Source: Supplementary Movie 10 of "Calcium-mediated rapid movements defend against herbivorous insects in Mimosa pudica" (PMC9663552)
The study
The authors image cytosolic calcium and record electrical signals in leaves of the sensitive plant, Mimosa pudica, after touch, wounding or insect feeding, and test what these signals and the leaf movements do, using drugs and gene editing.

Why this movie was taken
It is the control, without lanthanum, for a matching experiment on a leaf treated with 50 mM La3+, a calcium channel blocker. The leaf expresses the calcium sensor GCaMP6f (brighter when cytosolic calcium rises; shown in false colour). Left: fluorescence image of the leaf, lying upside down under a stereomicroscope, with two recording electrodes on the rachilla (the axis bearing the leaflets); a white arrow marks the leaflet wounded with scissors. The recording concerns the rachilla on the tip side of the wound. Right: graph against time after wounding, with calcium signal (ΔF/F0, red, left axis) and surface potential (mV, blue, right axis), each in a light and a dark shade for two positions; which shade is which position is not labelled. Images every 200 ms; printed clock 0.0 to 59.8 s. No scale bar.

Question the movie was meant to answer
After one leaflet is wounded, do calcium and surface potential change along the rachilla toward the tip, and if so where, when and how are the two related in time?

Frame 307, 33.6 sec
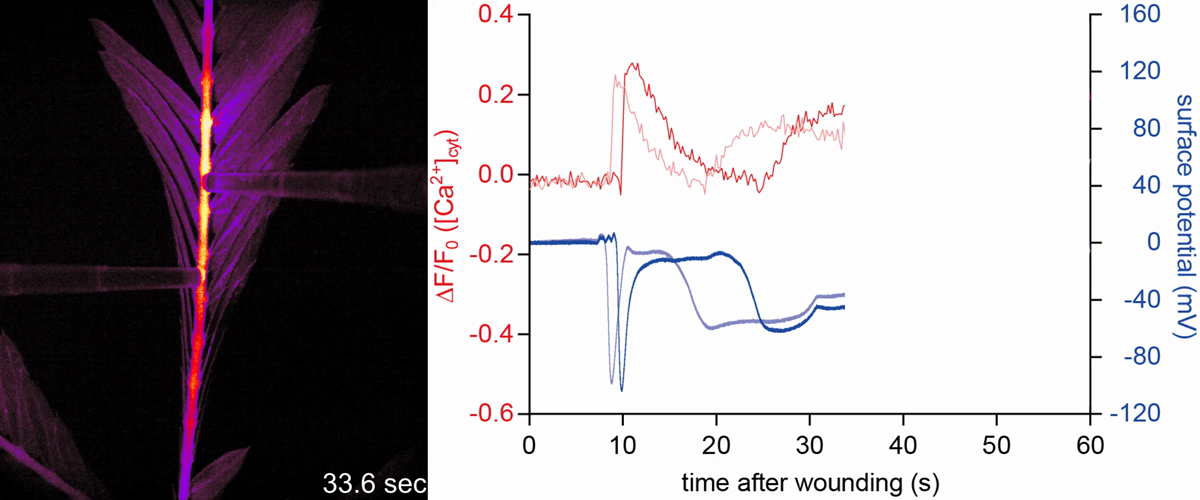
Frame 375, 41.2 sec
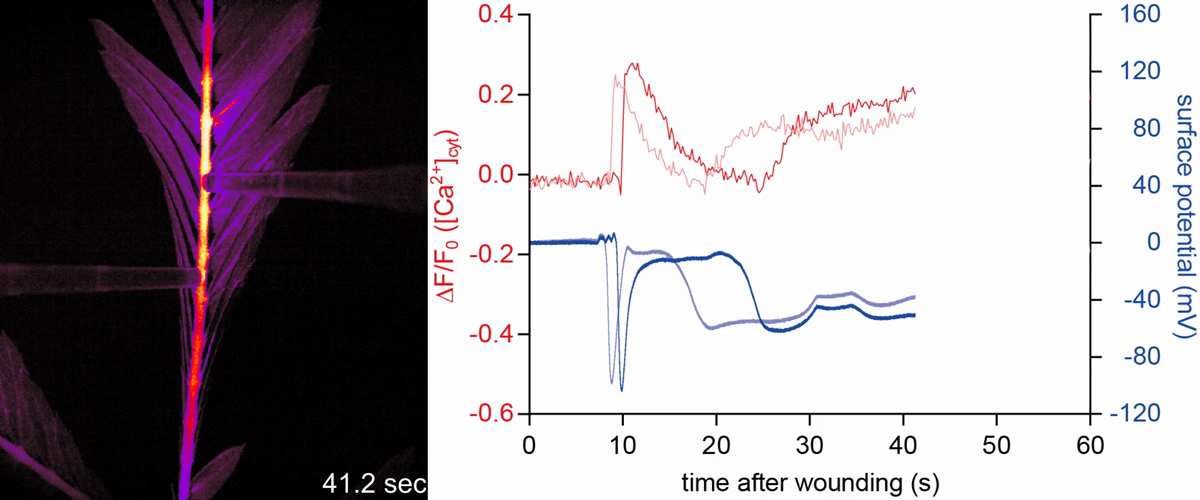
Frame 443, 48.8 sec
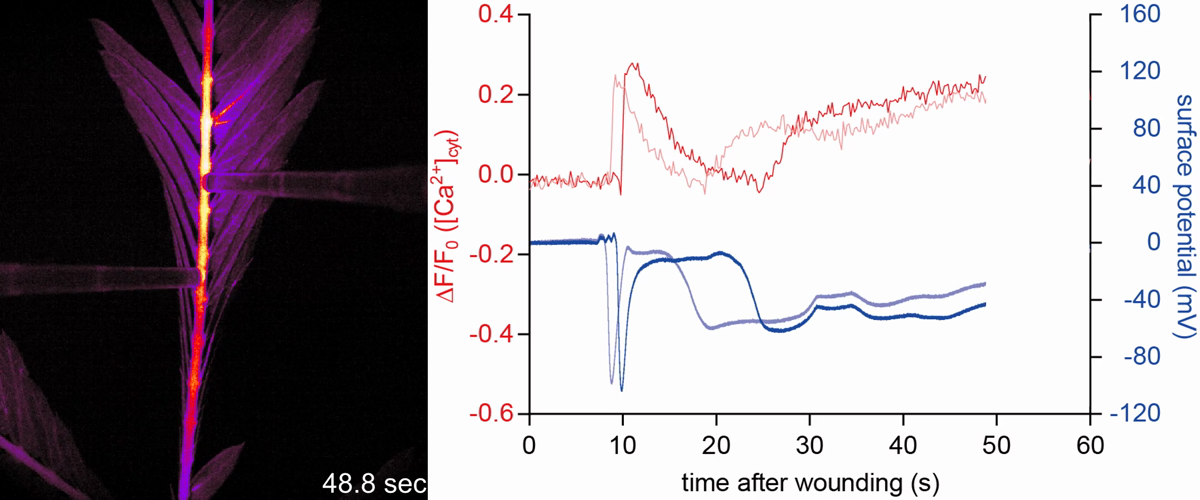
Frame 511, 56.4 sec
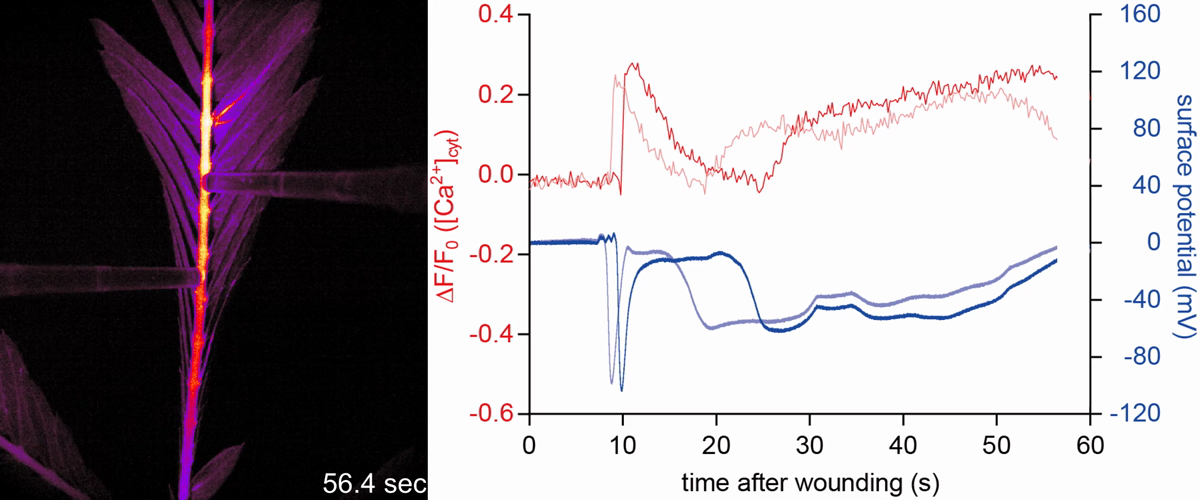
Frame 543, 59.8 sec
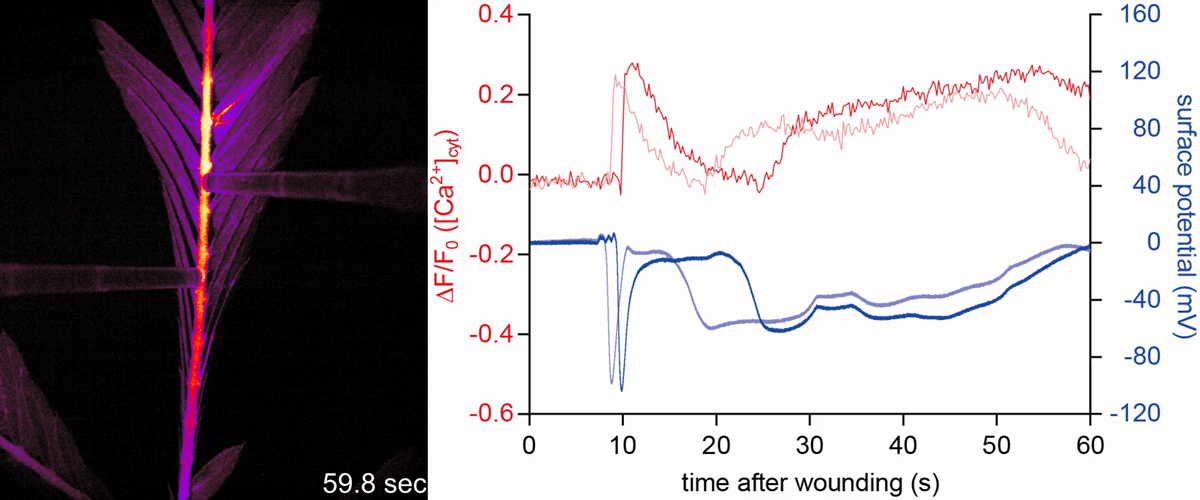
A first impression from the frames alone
Calcium appears to enter a leaflet vein during the slow wave, long after that leaflet folded. Frames: a narrow streak appears at the leaflet base from about 34 s, lengthens outward over several seconds, gains a short second branch and persists to the end while the leaflet is almost still. No such outward-growing streak is seen when the fast wave passes and the leaflet folds. The streak lies on the wounded side, with no clear equivalent opposite. Inference: the slow wave may turn into leaflet vasculature and carry a wound signal into the blade, while the fast wave serves mainly to trigger the pulvinus; the side bias could reflect vascular sectors. Caution: this leaflet base was already bright before the response, and folding during the fast wave may have hidden a similar earlier signal.

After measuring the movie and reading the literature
Slow wound signal enters undamaged, already folded leaflets
In one cut Mimosa leaf, with weaker signs in two others, a thin line of brighter calcium-sensor signal creeps outward along veins of undamaged leaflets after the second, slow calcium wave passes, many seconds after they folded.

When a Mimosa leaflet is cut, two calcium waves pass along the rachilla. The first is fast and folds the leaflets. The second is slow and goes with the variation potential. The paper follows both on the rachilla, and a vein wave only in the cut leaflet. The question here was whether the second wave also enters leaflets that were not cut.

The tests that would settle this are missing: no calcium-insensitive reference, no touch-only leaf among the movies opened, and no leaflets held flat. What follows is brightness, read as calcium.

In the named leaflet a thin line starts near the base at about 33 s and lengthens outward for more than 10 s, with its direction almost fixed. A moving or refocusing blade would not easily give that. Difference images show more than the first reader saw: all six wounded-side leaflets that I traced have such a front, beginning at the wound end. Each starts at or after arrival of the slow wave at its node, with uneven lags of 0.2 to about 5 s. The fronts move at about 0.3 mm/s in projection, against about 0.8 mm/s for the slow wave on the rachilla. The named leaflet is the brightest case, and was already bright before the response.

Two other untreated leaves show the same kind of front after their slow wave: two leaflets in Movie 14, weakly, and one in Movie 13. Both movies stop at about 20 s. In the one lanthanum leaf, Movie 12, no front appears, but there the fast wave is missing too. Movies 9 and 5 cannot test it.

Two parts of the first reader's inference are weaker. No vein rise is seen in the named leaflet as the fast wave passes, but this is one leaflet and folding begins within about a second. The side bias is striking here, with no rising pixels on the unwounded side, and Movie 14 mirrors it. But Movie 13 shows its one clear front opposite the wound, and the unwounded side here exposes less blade. Vascular sectors are possible, not shown.

The paper's figure of this leaf stops at 20 s, and I found no mention of vein entry into undamaged leaflets. Calcium waves along veins of unwounded leaves, at similar speeds, are known in Arabidopsis, where bulk flow of amino acids is the proposed cause; the cause here is untested. This is a new case of a known kind: nine leaflets in three leaves.

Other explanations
1. Leaflet motion, focus or unfolding exposes a bright vein (about 8%). For: this vein was bright at rest and dimmed on folding; some falling pixels at frames 371-391 and large basal leaflet shifts after about 405. Against: near-constant angle, graded front, no falling pixels on the right in frames 190-360 at the main threshold.

2. Light from the brightening rachilla scatters into the leaflet (about 2%). Against: fronts detach from the rachilla and travel up to 80-90 px.

3. Delayed vein entry started by the fast wave (about 10%). For: no leaf with a fast wave alone was opened; lags to the slow wave are uneven. Against: vein starts spread over about 15 s (frames 195-328), like the slow wave, while the fast wave crosses the field in about 5 s.

4. For the side bias only: unequal visibility or folding (about 65%) against vascular sectors (about 35%). For sectors: 0 v many here, and Movie 14's visible fronts are on its wounded left side although its right blades are broad. Against: Movie 13, wounded on the left, has its one clear front on the right.

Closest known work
Nearest, PMC9586480 (opened, passages): in Arabidopsis, wound-evoked vascular calcium waves run along veins, including in unwounded leaves, at about 100-500 um/s, explained by bulk flow of amino acids, followed by slower waves out of the veins. Same: vein wave in unwounded organs, similar speed. Left as new: serial entry into a row of undamaged Mimosa leaflets during the slow wave, after they have folded.

PMC9663552 (source, opened): slow rachilla wave, and a vein wave in the wounded leaflet only.

PMC4399992 (opened, passages): herbivore-induced chemistry in Arabidopsis follows vascular sectors. Same: possible sector bias. Differs: slow biochemistry, no calcium.

Seen as search results only, not opened: PMC7284940, PMC10198565, PMC11850895, PMC12411437.

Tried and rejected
The first outward kymograph showed a bright line during the fast wave; it was the authors' drawn yellow arrow. With the arrow masked, no rise remained. Red-blue pairs in basal leaflets after about frame 405 are a leaflet shift and were excluded. In Movie 14 large counts near frame 256, with both signs, are motion and were not used. Movie 12 gave only isolated pixels (at most 8 per side). A left/right split of the slow wave within the rachilla was inconsistent between stretches, so no claim is made. A first fit of rachilla arrival failed and was redone. Movie 9 could not serve as a replicate. Index values were not converted to dF/F0.

